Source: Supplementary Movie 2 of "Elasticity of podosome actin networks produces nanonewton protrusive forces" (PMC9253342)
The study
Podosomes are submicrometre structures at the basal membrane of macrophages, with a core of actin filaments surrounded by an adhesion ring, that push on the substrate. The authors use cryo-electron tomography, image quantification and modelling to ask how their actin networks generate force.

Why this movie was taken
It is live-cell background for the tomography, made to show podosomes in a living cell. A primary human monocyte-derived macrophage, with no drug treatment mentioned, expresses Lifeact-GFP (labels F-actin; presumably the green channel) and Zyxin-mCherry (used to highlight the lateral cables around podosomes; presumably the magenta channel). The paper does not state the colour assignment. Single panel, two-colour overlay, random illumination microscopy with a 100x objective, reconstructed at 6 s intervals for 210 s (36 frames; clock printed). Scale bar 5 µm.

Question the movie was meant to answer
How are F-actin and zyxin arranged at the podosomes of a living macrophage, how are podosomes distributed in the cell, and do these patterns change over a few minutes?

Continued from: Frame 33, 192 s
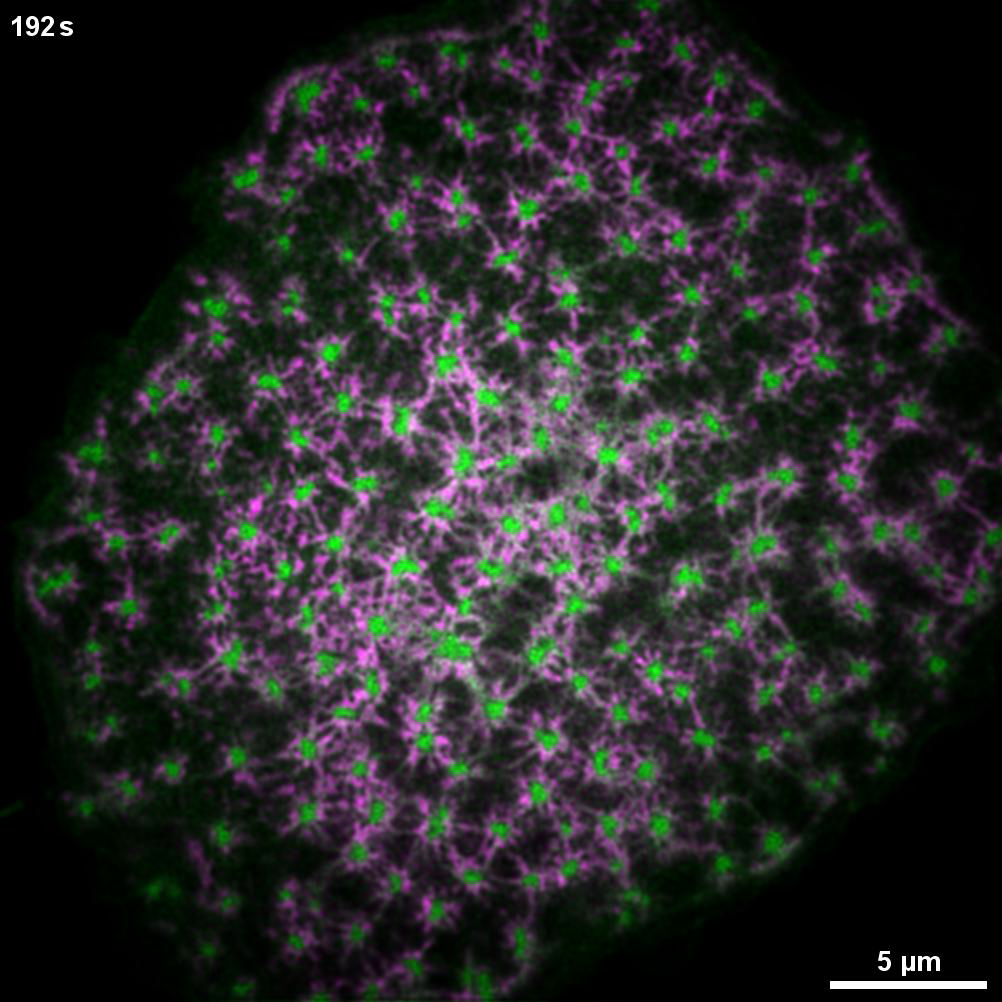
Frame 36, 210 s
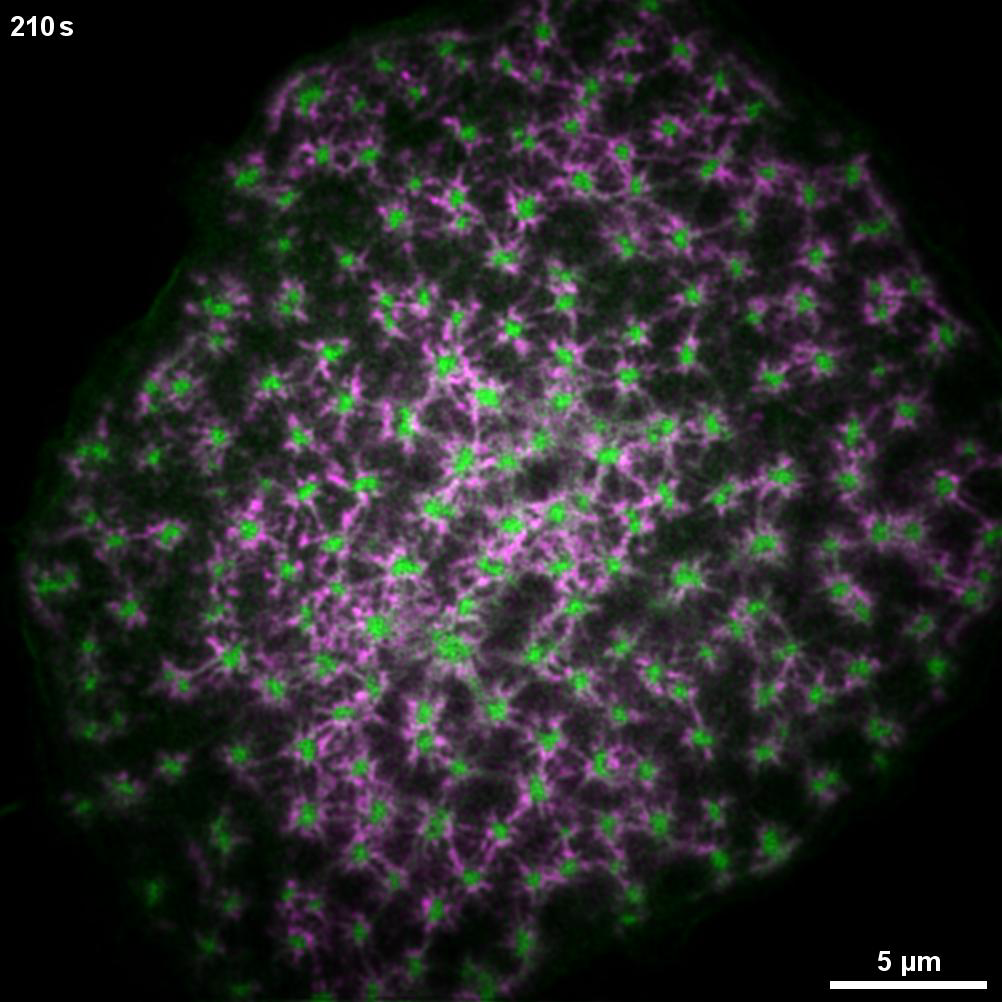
The macrophage ends the movie with actin and zyxin still turning over locally, while about nine in ten podosomes keep their place over these last 18 s. Beside the large cluster, a neighbouring Lifeact core loses about two fifths of its bright area, mostly in the last 6 s, with only a slight fall in the zyxin around it. Strands across the adjacent gaps look fainter, as expected if a weakening core unloads its cables, but the whole field softens in the final frames, so a small focus change could explain part of this. Just across this gap, a thick zyxin strand strengthens between two central podosomes with little change in their cores, and against that general softening, so cables are probably also regulated independently.

Near the margin, a diffuse core becomes compact and gains zyxin spikes, while another below the cluster fades. The fringe-side outlier's outer zyxin arc weakens further, and zyxin falls along most of the edge opposite. The gap near the zyxin-lined margin partly fills in, so it was at least partly reversible.

Over 210 s, then, roughly seven in ten of the initial podosome sites still hold a core, while actin content and zyxin connections change at most of them; force itself remains unmeasured.

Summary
The macrophage covers its adherent surface with roughly 220 podosomes. From other work, Arp2/3-driven actin cores push on the substrate while adhesions and actin cables probably pull back. At 0 s, Lifeact-rich cores sit in spiky zyxin arrays that often reach neighbouring podosomes. Cores that persist shift little, about 0.1 µm per 30 s, but their actin changes without field-wide synchrony, probably through local shifts between polymerisation and disassembly. About 70% of the initial sites still hold a core at 210 s (16% would by chance); others dissolve, merge or split, and new cores appear. This fits a podosome lifetime near ten minutes measured in primary macrophages (PMC5802837). One central core fades by 60 s and is bright again at the same site by 114 s. Two adjacent cores draw into a multilobed cluster by 84 s; its bright area peaks near 132 s and then shrinks by about two fifths, though the body persists to the end. Zyxin strands rearrange somewhat faster than the cores. Zyxin along one edge breaks up and partly returns but ends clearly lower, while the mean over the cell interior falls only about 5%. On the opposite side the podosome-free Lifeact fringe protrudes, retracts and protrudes again, ending near its starting line.

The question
The movie answers the question clearly for arrangement and distribution, and partly for dynamics. F-actin is concentrated in compact cores about half a micrometre wide and zyxin in radial, often connecting strands around them, with only occasional closed rings (0 s). This contrast also supports the presumed channel assignment. Podosomes fill most of the adherent surface, leaving irregular gaps and a podosome-free fringe, and the overall pattern persists from 0 to 210 s. Individual cores and strands change within tens of seconds (compare 0, 60 and 114 s, then 162 and 210 s). Zyxin around the cores also dips by about 10% across the cell between 114 and 138 s and largely recovers by 162 s; this may be biological or an imaging drift. The field softens slightly near 60 s, 114–126 s and in the last frames, so fine strands seen there need caution. A single basal view of one cell cannot separate fusion from close approach, polymerisation from axial movement, or cable loss from zyxin release. It does not measure force.

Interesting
1. A podosome can apparently lose much of its core and rebuild it in place (0, 60 and 114 s). Zyxin around it falls and returns too, so any memory of the site may lie in another part of the adhesion. Other faded cores never return. I am confident of the intensity change, less so of disassembly. Three-dimensional imaging with an adhesion-ring marker and actin photobleaching would test this.

2. Across about 200 followed podosomes, changes in core actin and surrounding zyxin are positively but loosely correlated in every interval (r about 0.4 to 0.6). One core beside the cluster shrinks and recovers together with its zyxin (114–168 s), whereas a sheath elsewhere thins around a core that keeps its actin (114–138 s). Core growth may load the cables, with further control of the cables or of zyxin binding. Myosin is not the obvious candidate: in dendritic cells zyxin's pattern survives myosin IIA inhibition, and myosin sits on a separate, dorsal filament set (PMC6858452). My confidence is moderate; time-lagged correlation, local force measurement and acute myosin inhibition in macrophages would test it.

3. The podosome border behind the fringe advances by about 0.8 µm, and new cores appear there, while the fringe's outer edge ends near where it began, so the fringe narrows. Podosomes may be colonising membrane already laid down by earlier protrusion. My confidence is low to moderate, from one cell; longer movies mapping podosome births against edge motion, with Arp2/3 inhibition, would help.

